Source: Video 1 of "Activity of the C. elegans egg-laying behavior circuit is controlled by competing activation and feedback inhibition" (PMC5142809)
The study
The authors record calcium in the cells of the egg-laying circuit in freely moving adult C. elegans hermaphrodites, and manipulate the circuit with mutations, optogenetics and drugs. Worms alternate between long inactive periods and short active states in which eggs are laid.

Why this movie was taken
It is part of the basic description of the HSNs, serotonergic motor neurons that synapse onto the vulval muscles. The HSNs express GCaMP5 (calcium reporter) and calcium-independent mCherry from the nlp-3 promoter, in a lite-1 lin-15 background, without optogenetic stimulation. False colour shows the GCaMP5/mCherry ratio: red high, blue low calcium. The large panel shows the moving worm, contrast enhanced so that body and laid eggs are visible; the inset is a stabilised crop of the HSN cell body and presynaptic terminus. Anterior left, ventral bottom. The movie opens with a title card; text labels mark events. Recordings were made at 20 frames/s; playback speed and scale are not stated.

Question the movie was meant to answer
Does HSN calcium change during an egg-laying active state, where in the cell, and how does its timing relate to egg release?

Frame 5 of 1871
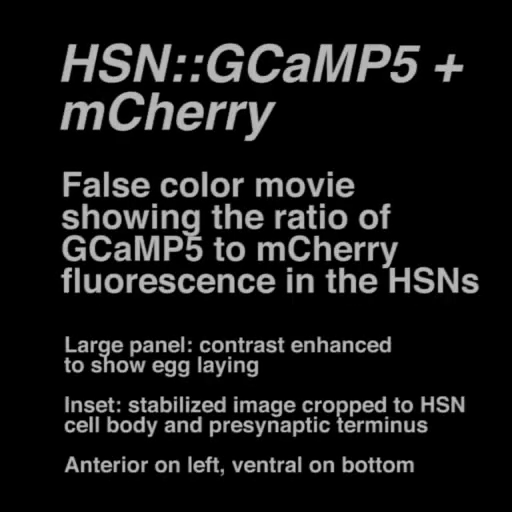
The egg-laying circuit holds fertilised eggs in the uterus until the vulval muscles contract together and open the vulva. Two HSN motor neurons, one on each side, command this. Each has a cell body near the vulva and an axon that makes presynaptic contacts at the vulva, onto the vm2 vulval muscles and the cholinergic VC neurons. From other work, HSNs release serotonin and neuropeptides, including NLP-3, and serotonin makes the muscles more excitable through G protein-coupled receptors rather than simply triggering each contraction. Worms typically stay inactive for around twenty minutes, then lay several eggs within a couple of minutes.

The experiment asks whether HSN calcium rises in this active state, whether at the soma, the presynaptic terminus or both, and whether it precedes each egg. Calcium entering during HSN electrical activity should brighten GCaMP5, while mCherry does not respond, so their ratio corrects for movement and focus in a crawling animal. The lite-1 mutation reduces the worm's avoidance of the blue excitation light, which could otherwise disturb behaviour.

This frame is only the title card. No worm or HSN is visible, so it cannot tell us whether the circuit is inactive or active, and the baseline calcium remains to be seen.

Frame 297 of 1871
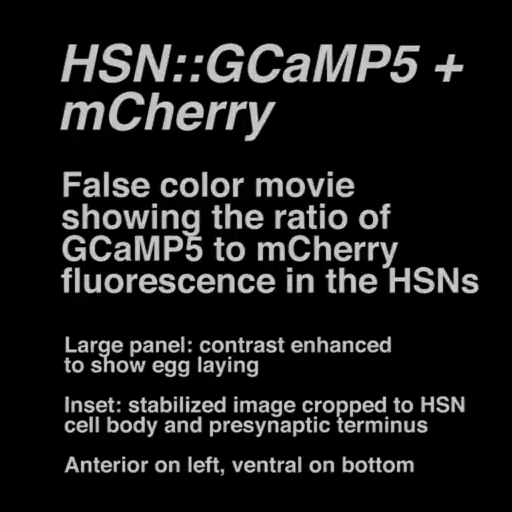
The HSNs and the rest of the egg-laying circuit are still out of view: the title card has stayed up for the whole interval, so no calcium, muscle or egg-laying change can be read from it, and these frames take up no time in the worm's behaviour.

The card does say which parts of the HSN will be followed, the cell body and the presynaptic terminus, and the distinction matters. Calcium at the terminus is the signal that should drive fusion of vesicles carrying serotonin and neuropeptide near the vm2 muscles, whereas calcium at the soma reports mainly whether the whole cell has been excited. If both rise together, activity probably spreads through the entire neuron; a rise at the terminus alone would point to local control at the synapse. Neither outcome has been tested yet.

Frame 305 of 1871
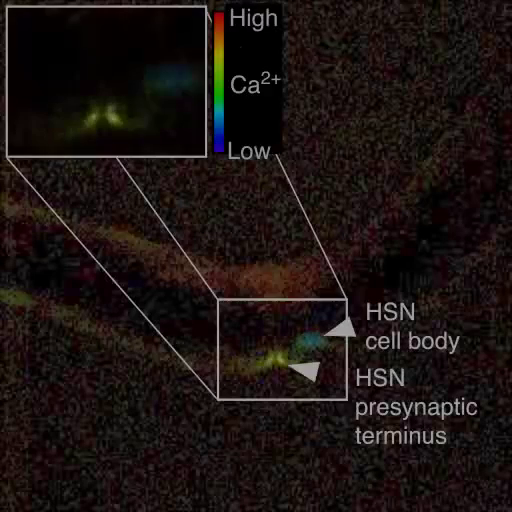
The HSN comes into view with an intermediate-to-high GCaMP5/mCherry ratio at its presynaptic terminus and a low ratio in its cell body. The soma lies just posterior and dorsal to the terminus, which forms two small spots with a gap between them, probably clusters of release sites where the axon meets the vulval muscles and VC neurons.

The terminus may hold more calcium at rest, or a transient may already be under way there. Equally, GCaMP5 and mCherry may be present in different proportions in the two compartments, so each is best compared with itself over time. One frame therefore cannot show local synaptic activation, and the fade-in makes overall brightness uninformative. The high ratio along the body edges is probably autofluorescence and noise amplified by the contrast enhancement, not HSN calcium. No laid egg is visible, so whether the circuit is inactive or about to become active remains open.

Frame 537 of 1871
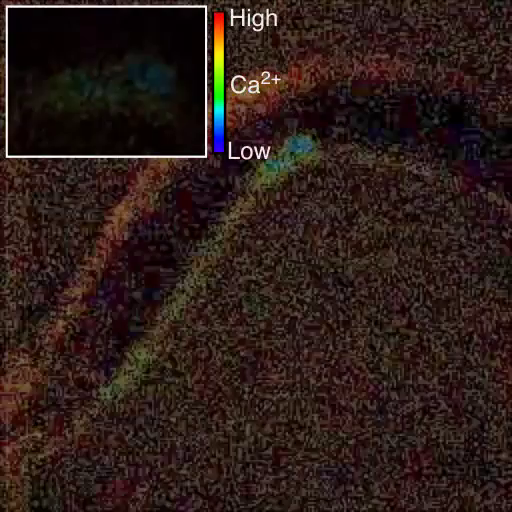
The HSN is now followed in a crawling worm, and its GCaMP5/mCherry ratio is low in the cell body and low to intermediate around the terminus, as expected if the neuron is quiet between bouts of activity. For most of this interval the neuron and body were identical, a held still, so that steadiness says nothing about HSN activity. The jump to a new posture also means the fall at the terminus cannot be timed as a calcium decay.

The lower ratio now favours an active or elevated moment in the still over a purely fixed difference in reporter content between compartments. The evidence is weak, because the HSN is dim and blurred and its two presynaptic spots are unresolved, so soma and background signal may mix in. The vulval region lies on the inside of a deep ventral bend, yet HSN calcium is not visibly high. No laid egg is visible, so this is probably the inactive state.

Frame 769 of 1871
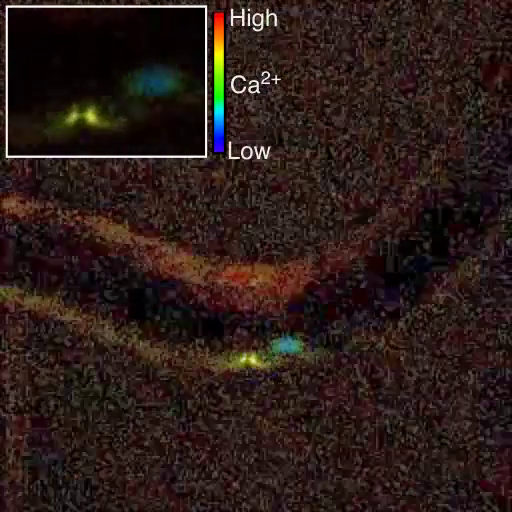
The HSN fires its first clear calcium transient, and the rise reaches both compartments. The soma's GCaMP5/mCherry ratio climbs first, from low to low-intermediate by about frame 660, while the terminus is still too blurred to score; between about 670 and 690 the two presynaptic spots then shoot from intermediate to high while the soma holds its plateau. Terminal calcium falls more slowly than it rose: the soma is back near baseline now while the terminus remains intermediate-to-high.

Excitation therefore probably spreads through the whole neuron, opening voltage-gated calcium channels that are denser, or act on a smaller volume, at the terminus, where calcium drives transmitter release. A soma that leads would fit other work suggesting that HSN activity starts there (PMC10081309), but the spots sharpen as they brighten, so blur may hide an earlier terminal rise. The slow terminal fall probably combines calcium clearance with GCaMP5 kinetics.

No egg has appeared, so this transient has not yet been followed by release, and a single one cannot establish an active state. The opening still matches this decaying phase in body posture as well as in ratios, so it was almost certainly taken from this same transient.

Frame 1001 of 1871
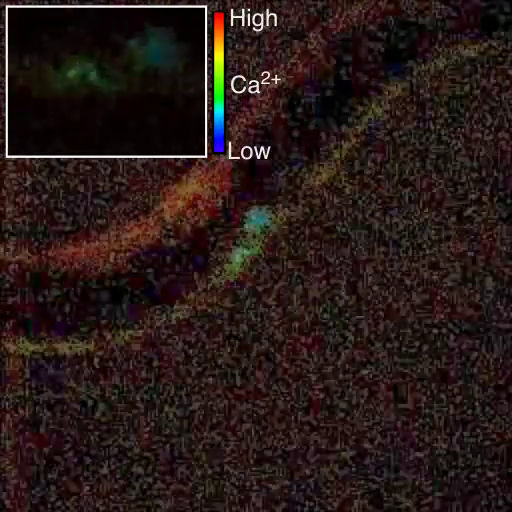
The HSN recovers from its first transient and returns towards rest, with no second transient. The GCaMP5/mCherry ratio at the presynaptic terminus drops most steeply at first, then eases from intermediate to low-intermediate, probably as voltage-gated calcium entry stops and pumps and exchangers clear the residue, with GCaMP5 unbinding stretching the tail. Transmitter release driven by this calcium should therefore be waning.

The soma, already near baseline, stays mostly low. Late in the interval it drifts up slightly, for longer than single-frame flicker, but the terminus does not rise with it and the cell is dimming and blurring, so it is not good evidence of new firing.

Meanwhile the vulval region passes from the outside to the inside of a body bend and partly back, while the terminal ratio keeps falling. Bending alone therefore does not evidently excite the HSN here. No egg has appeared, so one isolated transient was not promptly followed by laying; clustered transients may be needed, which remains to be seen.

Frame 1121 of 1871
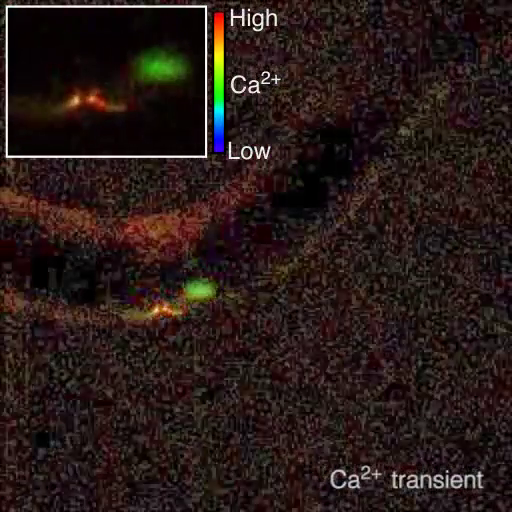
The HSN fires a second transient, stronger in the soma than the first. It first completes its recovery, with the GCaMP5/mCherry ratio low in the soma and low-intermediate at the terminus. Then both compartments rise abruptly: the two presynaptic spots and adjoining axon reach a high ratio while the soma is only low-intermediate, and the soma then climbs to a clear intermediate level as the spots edge higher.

The terminus thus nears its maximum sooner. Calcium channels probably fill its small volume quickly, while the larger soma fills more slowly; repeated spikes could also add up there. The neuron sharpens as it brightens, but defocus alone would not readily explain the soma's continuing ratio rise. The stronger somatic response supports whole-cell excitation, perhaps by a longer burst.

Recurrence could mean the circuit is entering an active state, with renewed serotonin and neuropeptide release onto the vulval muscles. No egg is visible yet, so neither that state nor the link to laying is established.

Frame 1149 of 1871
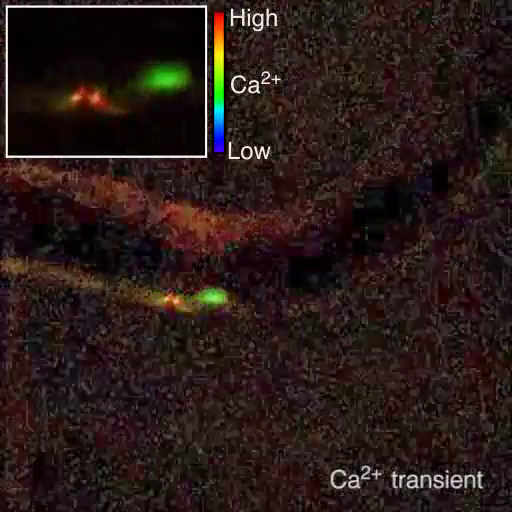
The HSN holds its second transient near peak at the terminus, while the soma passes its own maximum. The GCaMP5/mCherry ratio stays high at the two presynaptic spots. The soma climbs a little further, peaks about ten frames in and then eases slightly to a steady intermediate level, a small step but clearer than the flicker on either side of it. Continued spiking probably keeps terminal calcium entry roughly matched to clearance, which would prolong serotonin and neuropeptide release near the vulval muscles, even as calcium in the soma is already trimmed. Slow unbinding of calcium from GCaMP5 could also stretch a briefer burst over so short an interval, and at the terminus the top of the ratio scale may hide further change.

The body bend meanwhile passes posteriorly, so the vulval region goes from the outside of the curve to a nearly straight segment and the soma swings into line with the terminus. The terminal plateau does not follow this change of posture, so it is unlikely to be a direct effect of bending or movement. No egg has emerged, so the circuit's output remains unseen.

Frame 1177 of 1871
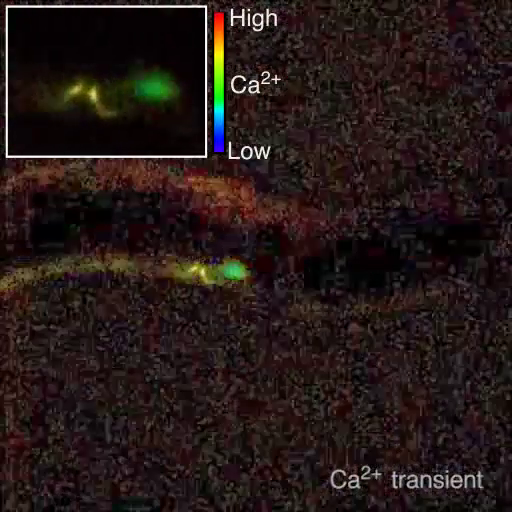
The HSN now leaves its plateau, and calcium falls in both compartments. The GCaMP5/mCherry ratio at the two presynaptic spots slips first, from high to intermediate-to-high. The soma holds its intermediate level a little longer, then drifts to low-intermediate. Firing has probably stopped or slowed, letting pumps, exchangers and buffering outpace calcium entry. A terminus with more membrane for its volume might be expected to clear sooner, but after the first transient the soma was near baseline while the terminus was still raised, so clearance order is not a fixed property of the two compartments. GCaMP5 unbinding blurs the exact lag, and the terminal ratio may have been near the top of the scale.

The spots and the curved axon beside them stay sharply resolved, so loss of focus does not explain the terminal fall, though the soma does dim. Neither compartment has reached its pre-transient level, so some vesicle release may continue, and another burst soon would start from raised calcium.

A ventral bend approaches the vulval region while calcium falls, again arguing against simple excitation by bending. No egg has emerged.

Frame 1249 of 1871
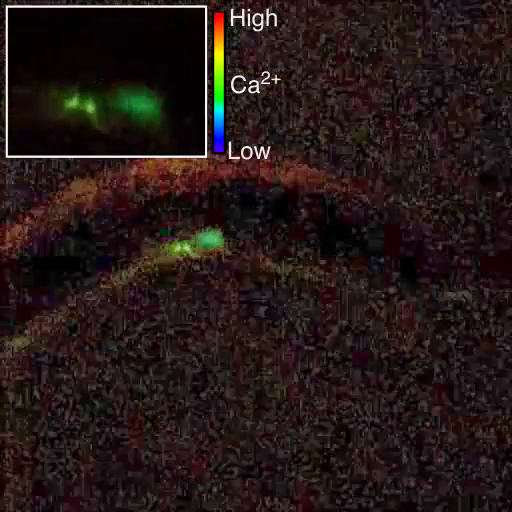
The HSN continues to recover from its second transient, with no new burst. The GCaMP5/mCherry ratio at the two presynaptic spots slides gradually from intermediate-to-high to intermediate, without the abrupt upstroke that marked both transients. Calcium is probably being cleared while little enters, so evoked release of serotonin and neuropeptide should be waning, although the terminus has not reached its earlier low-intermediate rest.

The soma behaves differently: after its early fall it simply holds, at about two fifths of the scale, twice the level from which this transient rose. Its clearance has stalled part-way, which suggests that some calcium is still entering or being released there, or that its buffers empty slowly. The spots blur briefly while the soma sharpens, so focus affects single readings, but the terminal ratio is still lower once they are resolved again.

The vulval region now lies inside a ventral bend, and calcium keeps falling at the terminus, so this posture does not by itself re-excite the HSN. No egg has emerged: two transients have not yet produced visible laying, though serotonin's modulatory effect on the vulval muscles could outlast the calcium signal.

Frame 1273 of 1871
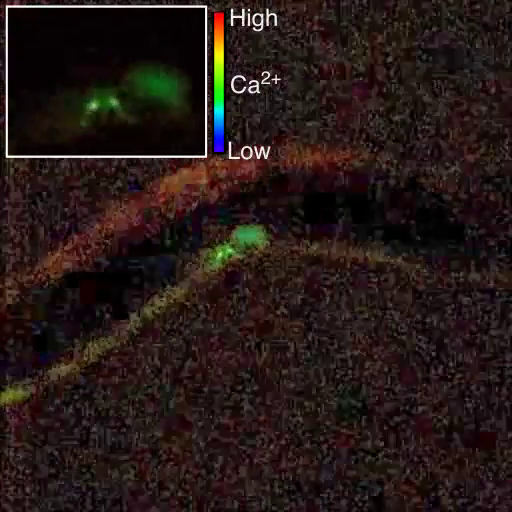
The HSN keeps recovering from its second transient, with no new burst. The GCaMP5/mCherry ratio at the two presynaptic spots eases a little further, from intermediate towards low-intermediate. The soma stays flat at low-intermediate, so the two compartments now read almost alike. The spots remain resolved, so blur does not explain the terminal decline. The soma dims in the inset, but its ratio does not fall.

The compartments converge because the terminus is still emptying while the soma has stopped part-way. Slow calcium release from somatic buffers or slow GCaMP5 unbinding could hold it there, but the soma returned to its low resting ratio before the terminus did after the first transient, so bulk alone is a poor explanation. A soma that stays mildly depolarised after the larger second burst is the other candidate. Either way a further burst would build on an elevated baseline.

The vulval region moves from the inside of the ventral bend towards its straighter anterior flank without any calcium upstroke. No egg has emerged.

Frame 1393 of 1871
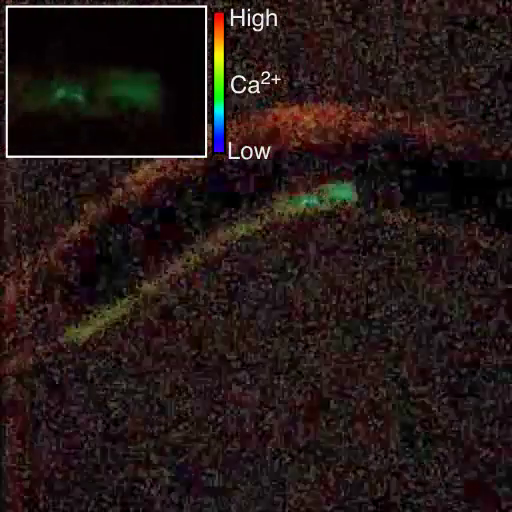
The HSN completes its recovery at the presynaptic terminus without firing again. The GCaMP5/mCherry ratio at the two spots keeps sliding smoothly from intermediate to low-intermediate, about the level from which the second transient rose. Calcium-driven release of serotonin and neuropeptide near the vulval muscles has probably fallen close to its resting rate.

The soma hardly changes. It stays at low-intermediate, about twice its ratio before the second transient, so the terminus now reads level with it. The neuron thus rests in a new condition: the synapse is back to baseline but the cell body is not. Residual somatic calcium cannot be separated from mild depolarisation, but a long, flat level looks less like simple emptying than the smooth decline at the terminus does. Both compartments dim at the end, but the spots remain distinguishable, so blur alone does not explain the terminal decline.

The vulval region slides forward out of the ventral bend and then back into it, probably a brief reversal, and the HSN shows no upstroke in either direction. No egg has emerged: two well-separated transients have not been enough to produce visible laying.

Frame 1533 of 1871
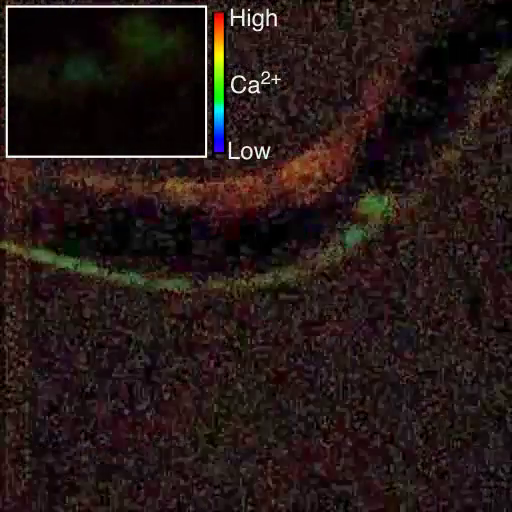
The HSN stays quiet after its second transient, with no abrupt joint rise in soma and terminus like the two earlier ones. The terminus holds at low-intermediate, its usual resting level. The soma slips only slightly and never regains the low GCaMP5/mCherry ratio it had before the second transient, remaining at about one and a half to two times that level. Because the terminus has returned to its old baseline, bleaching of mCherry alone does not readily explain the difference. The cell body therefore probably carries raised calcium, either residue held by slow buffers or a mildly depolarised membrane with continued entry; a level this persistent makes slow GCaMP5 unbinding alone unlikely.

At the end the soma reads intermediate while the terminus stays low-intermediate. This could be the start of somatic calcium entry, but both earlier transients were strongest at the terminus, and the cell is now dim and blurred, so background probably contributes.

The vulval region passes from the inside of a ventral bend to the outside of a dorsal one. The terminus shows no upstroke, so stretching this side of the body does not evidently excite it. No egg has emerged, and transmitter release is probably near rest.

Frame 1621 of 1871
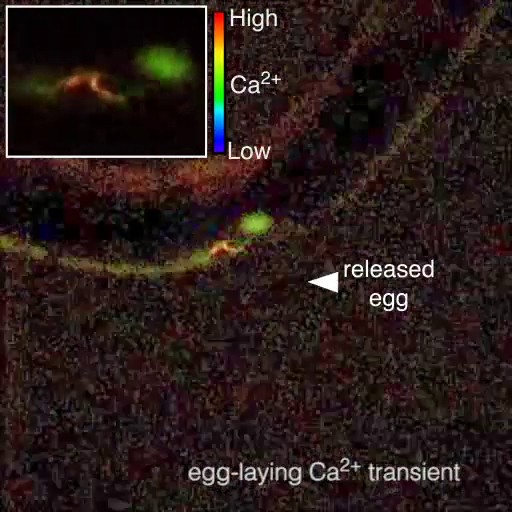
The HSN fires its third transient, the one the authors label as egg-laying. Before it the soma drops back from its brief intermediate reading to low-intermediate and the terminus stays at rest, so that reading was probably background in a blurred cell. Then, around frame 1570, the two presynaptic spots and adjoining axon jump to a high GCaMP5/mCherry ratio and the soma follows within a few frames. The somatic peak is the highest of the three transients, but it starts from a raised baseline, so its added rise is no larger than before. Whole-cell excitation is again the likeliest cause, with sustained terminal calcium driving transmitter release onto the vulval muscles. The terminus eases only slightly from its peak.

The authors' label for a released egg appears about 50 frames after the upstroke, while calcium is still high, although the egg itself cannot yet be made out. This order fits the HSN promoting laying, probably by making vm2 muscles excitable enough to open the vulva. The first two transients reached similar terminal ratios, and the second held them about as long, yet no egg followed. In other recordings too, eggs coincide with HSN calcium peaks but many peaks lack an egg (PMC10081309). Muscle readiness, VC input, accumulated serotonin or an egg in position may also matter.

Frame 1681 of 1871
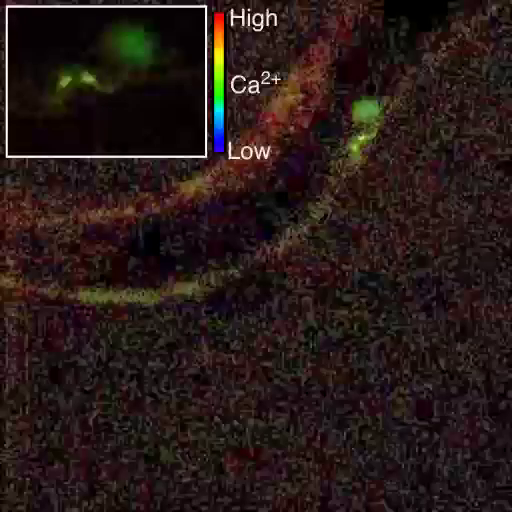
The worm's egg now becomes visible outside the body, and the HSN leaves the peak of its transient as it does so. About 60 frames after the calcium upstroke a single dark oval lies against the ventral body wall at the vulva, just ventral to the presynaptic terminus; it was absent a few frames earlier, so it has just been laid. The GCaMP5/mCherry ratio at the two presynaptic spots, already easing, falls from high to intermediate-to-high and then towards intermediate, while the soma slips from intermediate to low-intermediate. The burst has probably ended, letting clearance outpace calcium entry. Inhibitory feedback after the egg passes is another possibility, but the second transient declined in much the same way without an egg, so nothing in the decay requires it. The spots stay sharply resolved, so defocus does not explain their fall. Serotonin and neuropeptide release should now be waning, though their effects on the vulval muscles may outlast it.

The egg stays behind as a landmark: the vulva moves tailward away from it, so the worm is reversing, and this brings no new upstroke. No second egg is evident, so a cluster of layings is not yet established.

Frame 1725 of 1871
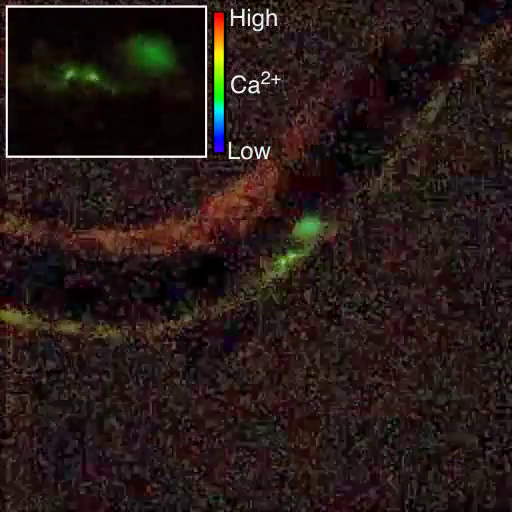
The HSN keeps recovering from its egg-laying transient, without a new burst. The GCaMP5/mCherry ratio at the two presynaptic spots declines gradually, from intermediate-to-high to about intermediate, and the soma eases a little within low-intermediate to intermediate. The spots and adjoining axon remain resolved, so defocus does not explain the terminal fall. With little new calcium entering, pumps and exchangers are probably clearing the remainder in both compartments. The terminus falls further because it started higher; as a share of its own rise, the soma recovers at a broadly similar pace this time.

The terminus is still above its level just before this transient, so some transmitter release may persist and a burst now would start from raised calcium.

The vulval region moves headward again along the outside of the dorsal bend and closes on the egg left beside the body, so forward crawling has resumed. The previous reversal and this return both occur while calcium falls, so neither direction of travel evidently re-excites the HSN. Only the one egg lies outside the worm.

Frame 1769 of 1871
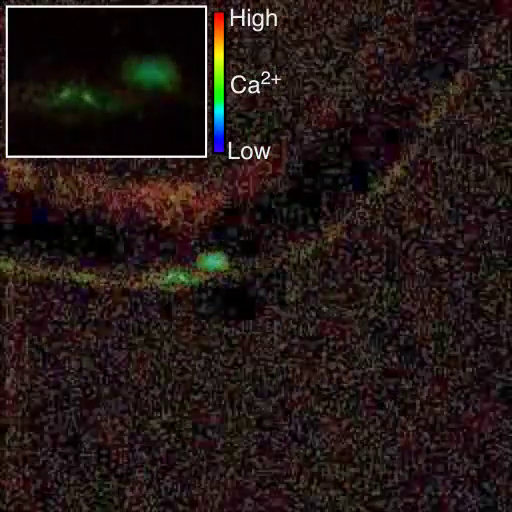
The HSN continues to clear calcium after its egg-laying transient and approaches rest, again without a new burst. The GCaMP5/mCherry ratio at the presynaptic spots slides gradually from intermediate towards low-intermediate. The soma holds steady for most of the interval and reads lower only at the end, in a single moment that could be flicker. Terminal calcium entry has probably stayed near baseline while pumps and exchangers remove the residue, so calcium-driven release of serotonin and neuropeptide should be fading. The spots soften slightly at the end, but their decline began while they and the adjoining axon were still sharp.

The worm crawls forward so that its vulva passes over the egg it laid, which ends just posterior and ventral to the HSN cell body. This dark oval is the earlier egg met again, not a new one, because it can be followed along the ventral side throughout. The vulval region enters the outer curve of the dorsal bend without any upstroke. One release after one burst therefore remains the only visible output, and the HSN has not followed it with the rapid string of bursts that might sustain further laying.

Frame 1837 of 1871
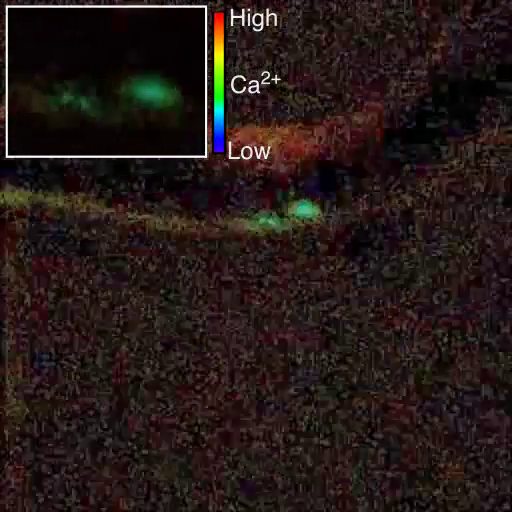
The HSN stays quiet as the tail of its egg-laying transient fades, and no fourth burst begins. The GCaMP5/mCherry ratio at the two presynaptic spots settles a little further to low-intermediate, close to the level before earlier bursts, so evoked release of serotonin and neuropeptide is probably near its resting rate. The spots soften at the end, so the last part of this small decline is less certain. The soma rises and falls around low-intermediate with no net trend, which confirms that its lower reading last time was flicker.

The vulval region straightens somewhat, then returns to the outer side of a shallow dorsal bend, without exciting the neuron.

No second egg can be identified. All three HSN transients were whole-cell, strongest at the terminus and well separated, and only the last preceded a labelled release. In this one animal, that fits HSN activity favouring laying through muscle readiness, rather than each transient forcing out an egg.

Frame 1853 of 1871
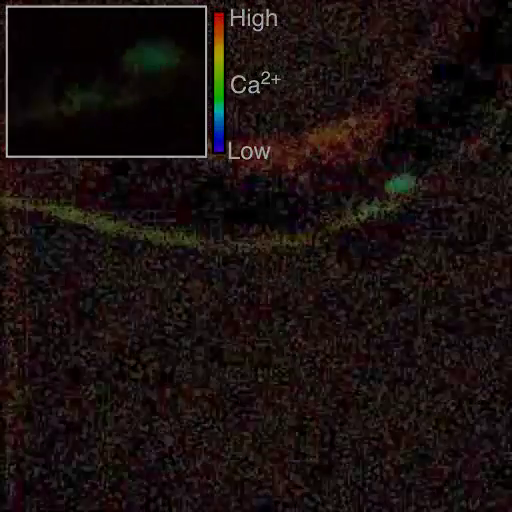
The HSN stays near rest to the end of the recording, with no fourth transient. The GCaMP5/mCherry ratio remains low-intermediate in the soma and around low-intermediate at the presynaptic terminus, where a brief slightly higher reading comes while the spots are blurred into the body-wall background and does not last. Voltage-gated calcium entry at the terminus is therefore probably minimal, and evoked release of serotonin and neuropeptide close to its resting rate. The final dimming is a fade-out that darkens the colour scale too, so it is not a calcium fall.

The vulval region slides tailward from the outer crest of the dorsal bend onto its posterior flank and comes back over the egg it had left behind, so the worm is reversing again, and the HSN does not respond. The dark oval now under the vulva is that same egg, which nears step by step, not a second laying.

The recording ends too soon to show whether the active state has finished or the HSN is merely between bursts, since its earlier transients were also separated by quiet periods.

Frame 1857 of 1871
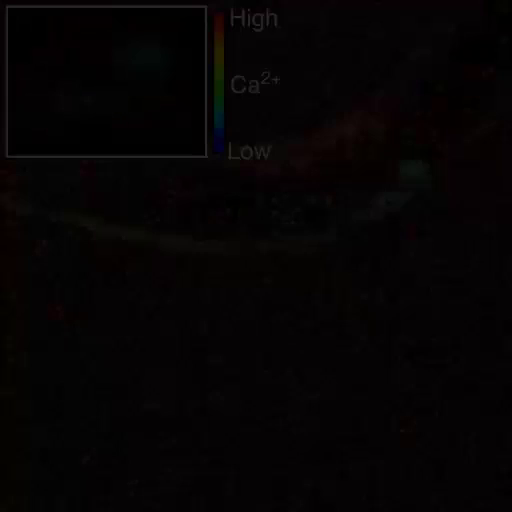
The HSN shows no new calcium event as the recording ends. The soma still reads at a low-intermediate GCaMP5/mCherry ratio where it can be made out. The presynaptic terminus is too faint and washed out to score, because the fade-out darkens the whole picture, colour scale included. The loss of signal there is therefore not calcium clearance, and a small terminal change could not be detected. The neuron most likely remains near rest, as it was just before the fade.

No second egg can be identified, so the evidence stands at three whole-cell transients with one labelled release, during the third. That release followed the calcium upstroke, consistent with the HSN promoting laying. Whether more bursts or eggs followed, and how long any serotonin or neuropeptide effect on the vulval muscles lasted, lies beyond this recording.

